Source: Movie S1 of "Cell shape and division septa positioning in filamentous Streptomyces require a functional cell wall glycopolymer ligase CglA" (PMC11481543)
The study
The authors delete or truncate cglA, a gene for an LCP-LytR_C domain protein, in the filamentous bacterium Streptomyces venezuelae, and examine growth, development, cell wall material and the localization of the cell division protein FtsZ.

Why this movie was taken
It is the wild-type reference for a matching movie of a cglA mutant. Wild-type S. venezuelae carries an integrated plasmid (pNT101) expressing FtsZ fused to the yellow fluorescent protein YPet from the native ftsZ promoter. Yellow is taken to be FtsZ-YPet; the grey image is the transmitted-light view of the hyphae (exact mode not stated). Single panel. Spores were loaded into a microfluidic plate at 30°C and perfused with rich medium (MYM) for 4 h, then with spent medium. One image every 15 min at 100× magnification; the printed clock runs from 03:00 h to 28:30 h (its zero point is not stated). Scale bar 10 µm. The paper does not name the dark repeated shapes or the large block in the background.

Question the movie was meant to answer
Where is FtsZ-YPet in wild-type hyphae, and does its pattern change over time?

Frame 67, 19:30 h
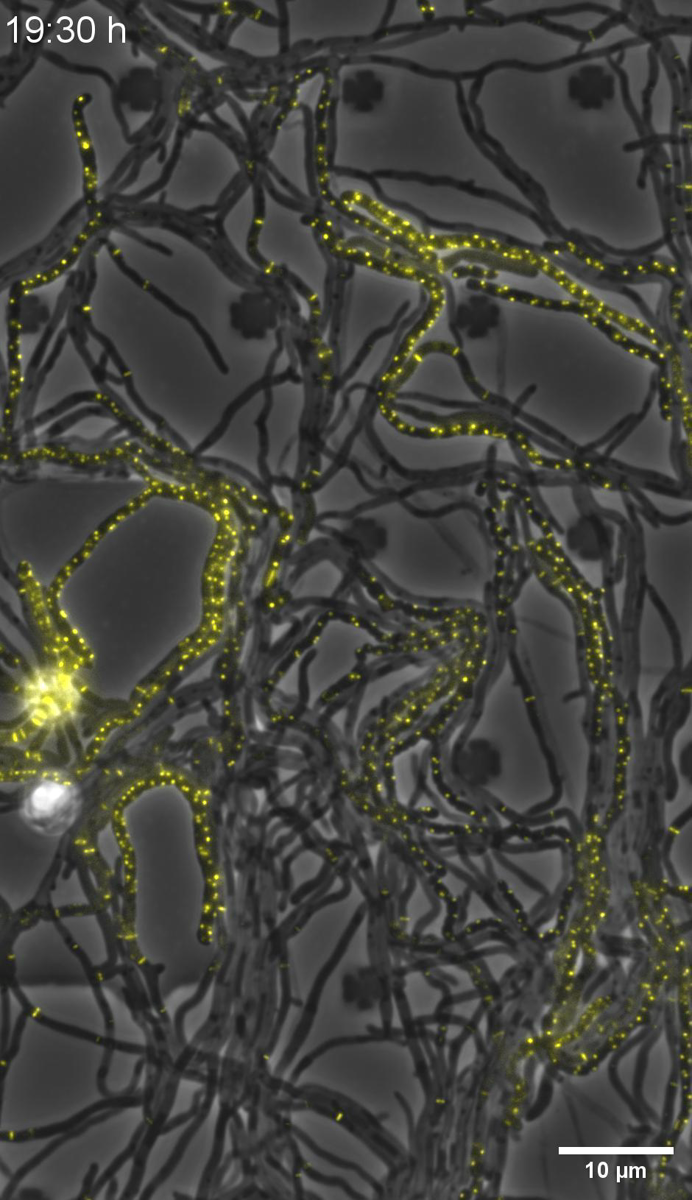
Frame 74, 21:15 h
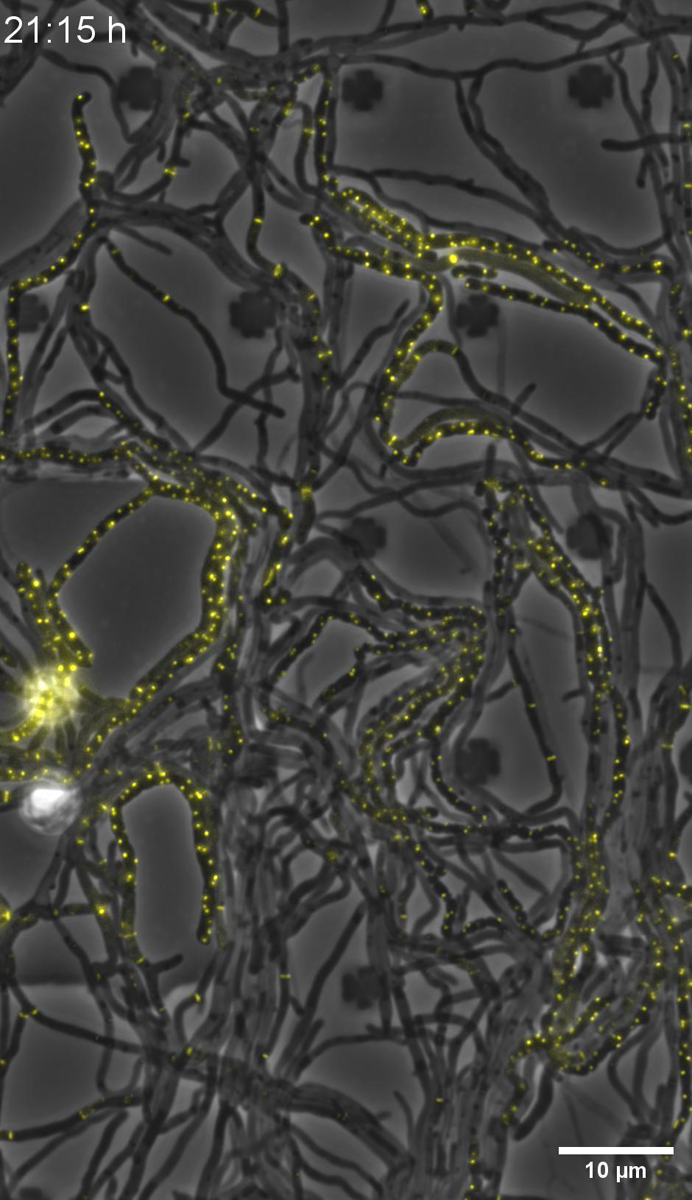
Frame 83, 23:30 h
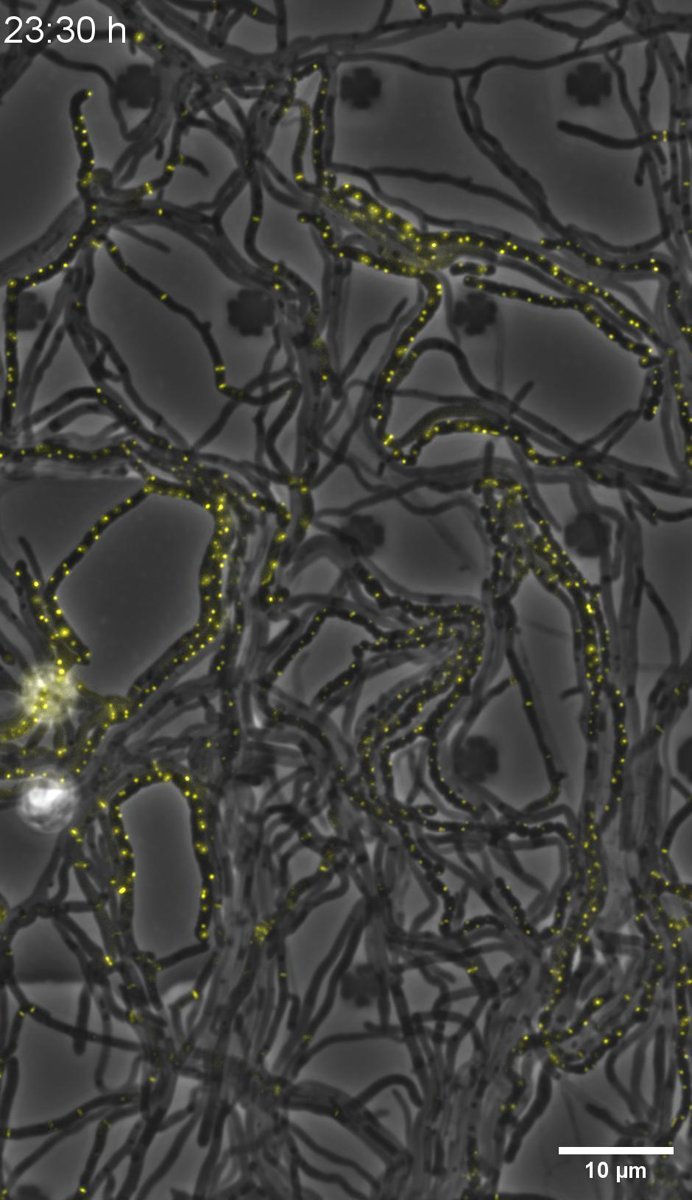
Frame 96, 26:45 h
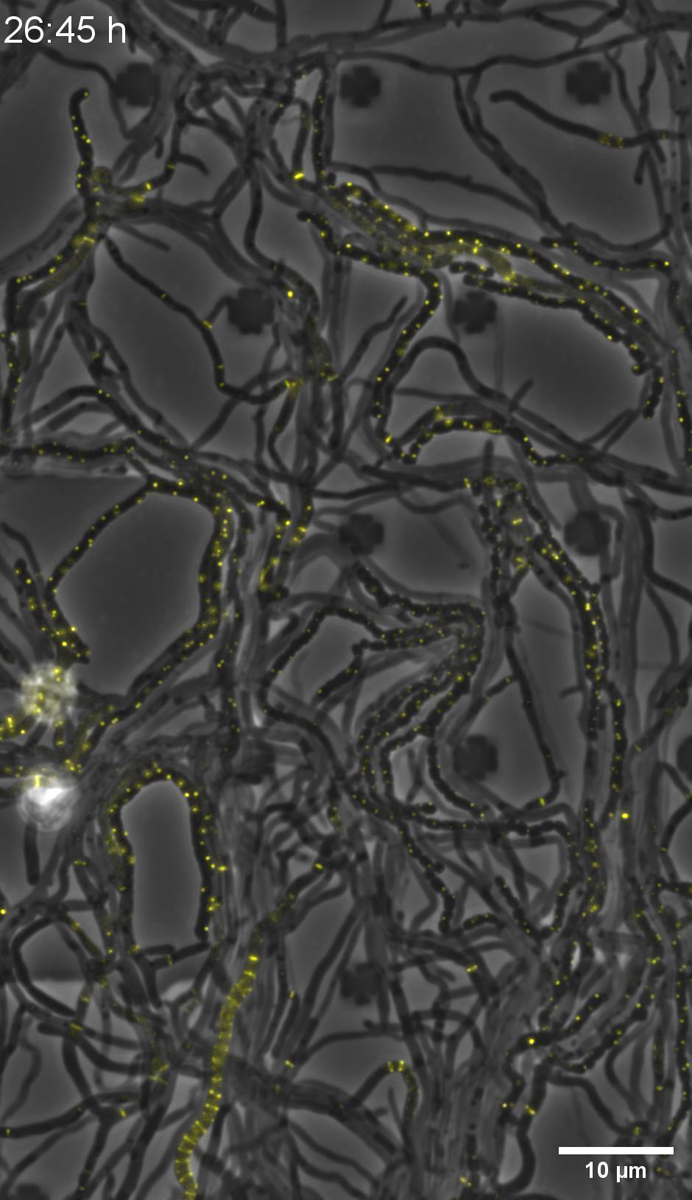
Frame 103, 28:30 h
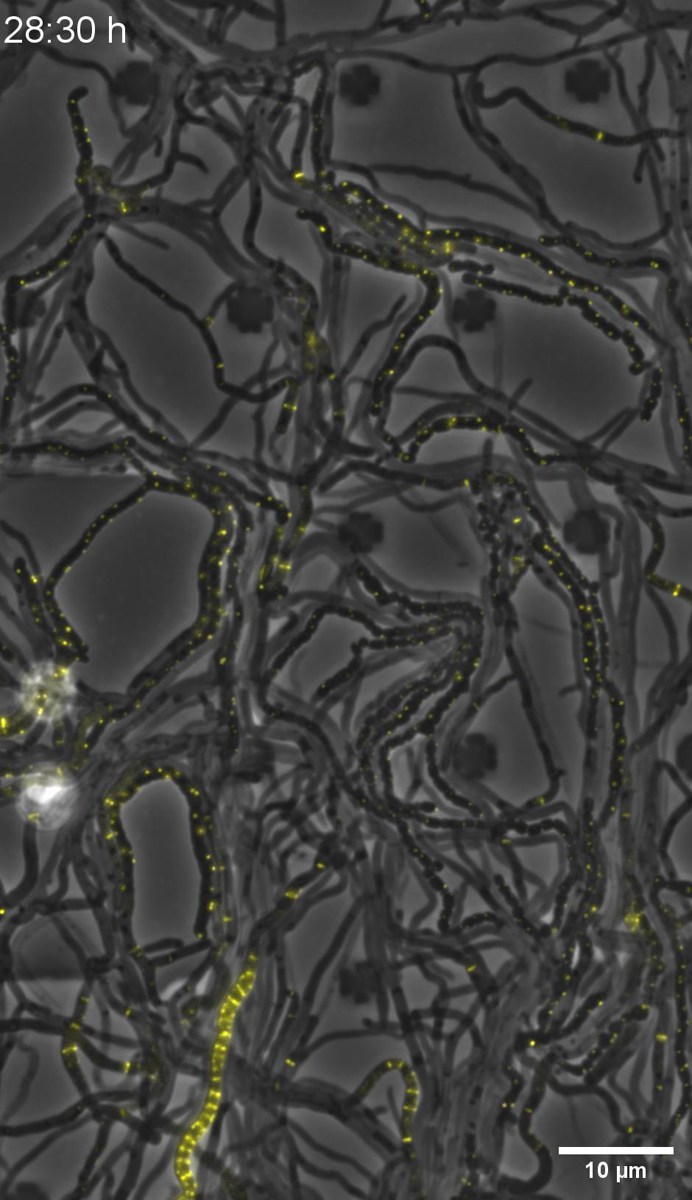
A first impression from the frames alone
A paired ring forms at the future boundary before the compartment below it commits. Seen: an irregular patch becomes crosshatched at 24:00 h and forms two sharp rings by 24:30 h. Diffuse FtsZ-YPet then rises below the rings and orders into a ladder by about 27:15-27:30 h, while signal above stays weak. The hairpin ladder also ends near a lone bright band. Inference: a new cross-wall may isolate a hyphal segment and so permit or trigger commitment, rather than merely border a decision already made. This would help explain why neighbouring compartments commit hours apart. The rise starts at nearly the same time as the rings, so order does not prove cause.

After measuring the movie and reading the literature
Division-protein ring marks a later spore chain's edge
In six of seven hyphae traced in a thread-like soil bacterium, a ring of the division protein FtsZ sat at the edge of the future spore chain one to four hours before the chain filled in, but nothing shows that this ring triggers the change.

What could not be tested comes first: no membrane marker shows whether a wall closes, and faint yellow is clipped to zero, so cause is untested and onset times are upper bounds.

Streptomyces hyphae lay occasional cross-walls while growing, then turn whole tip segments into spores using ladders of FtsZ rings. The claim was that a paired ring forms at the future edge of one segment before FtsZ rises below it, and that the new wall might trigger the change.

The pixels confirm the sequence. In the focal hypha a patch appears at frame 80, becomes crosshatched, and is two fixed rings by frame 87. FtsZ on the tip side is half-maximal only at frame 97. The structure also shifts about 5 µm tipward before it stops, with little image drift or shift of the phase texture.

It recurs. An edge ring is in place 1.25-3.5 h before half-maximal FtsZ in 6 of 7 traced ladders: 4 of 5 wild type and 2 of 2 in the cglA mutant. The curved hypha is the exception. In five ladders no position inside the future ladder held a ring as bright at that moment, so the match is not chance, though I chose the ladders by eye. A tipward shift precedes the edge in 4 of 5 wild-type ladders, one judged by eye. Bands also shift and stop inside ladders, and frames 15 min apart cannot tell movement from reassembly.

Triggering is weak. Faint tip-side FtsZ comes before the fixed ring in 4 of 6 ladders (one by eye) and after it in 2. Earlier rings in the mutant were not followed by ladders in the segment beyond them. Published sepX mutants without cross-walls still make ladders throughout the mycelium, although late and inefficiently. That fits walls that confine a programme better than walls that start it. Confinement is not perfect: some signal also rises behind the edge, most clearly in the arch.

The source paper reports only ladder formation; Fig 3A is one still of the upper-right ladder. The nearest opened paper is the SepX study, which already places ladders in the tip compartment and proposes that compartments order development. Left as new is the timing of the edge ring in single hyphae and its tipward shift. A classic study of FtsZ assembly could not be opened, so an earlier description may exist.

Verdict: observation confirmed; edge before ladder seen in 6 of 7; triggering not supported.

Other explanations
1. The new wall triggers or permits commitment (about 12%). For: ring leads half-maximum in 6/7; sepX mutants sporulate late and poorly, so compartments matter. Against: weak rise first in 4/6; rings without ladders; sepX ladders form anyway.
2. Ring and rise are two readouts of one programme, the ring being merely the first FtsZ assembly (about 18%). For: patch and faint distal signal start within a few frames of each other in focal, upper-right and arch. Against: 3.5 h gap in M2b; many similar rings not followed by a ladder.
3. Artefact: hypha sliding, drift, or neighbouring hyphae overlapping (about 5% for the edge ring; more for the travel). Against: checks (arch phase shift -1 to +1 px per frame against 64 px of travel). For: focal and upper-right hyphae cross others; steps of up to 26 px per 15 min in the arch could be disassembly and reassembly at successive sites, not movement.
4. Bleaching, splicing, display scaling: no abrupt whole-frame jump, but clipping limits the onset order.

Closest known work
NEAREST: PMC8748795 (opened; SepX, S. venezuelae). Same: ladders form near synchronously in the tip compartment; without cross-walls they spread through the mycelium; authors propose compartments allow local accumulation of regulators and ordered progression. Left as new: per-ladder timing of the edge ring before FtsZ rises, and its tipward shift in wild type. They report dynamic spirals only in the sepX dynB mutant passages I read.
PMC4852455 (opened; FtsZ-YPet every 15 min): diffuse FtsZ rises 42 ± 7 min before growth stops, ladder about 33 min later, ring positions fixed. No edge ring in passages read.
PMC7968930 (opened): ladders in the tip cell compartment, kymographs; no edge ring in passages read.
PMC2625393 (opened): foci before complete rings; no travel.
PMC4850268 (opened): FtsZ upregulation starts sporulation septation.
PMC9823044 (opened): cites Grantcharova 2005 on FtsZ assembly dynamics, which I could not open.

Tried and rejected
My earlier statement that the upper-right hypha lacks an edge ring was wrong: the trace had stopped short of its edge. Extended, it has a ring fixed from frame 31. Ring strictly before any distal FtsZ: rejected (4/6 rise first). Edge ring in every ladder: rejected (curved hypha). Travel only at edges: rejected. Drift and body sliding as the main cause: not supported. Unusable: hairpin proximal comparison; focal tip distance; M2b band slope (peak jumps between bands).

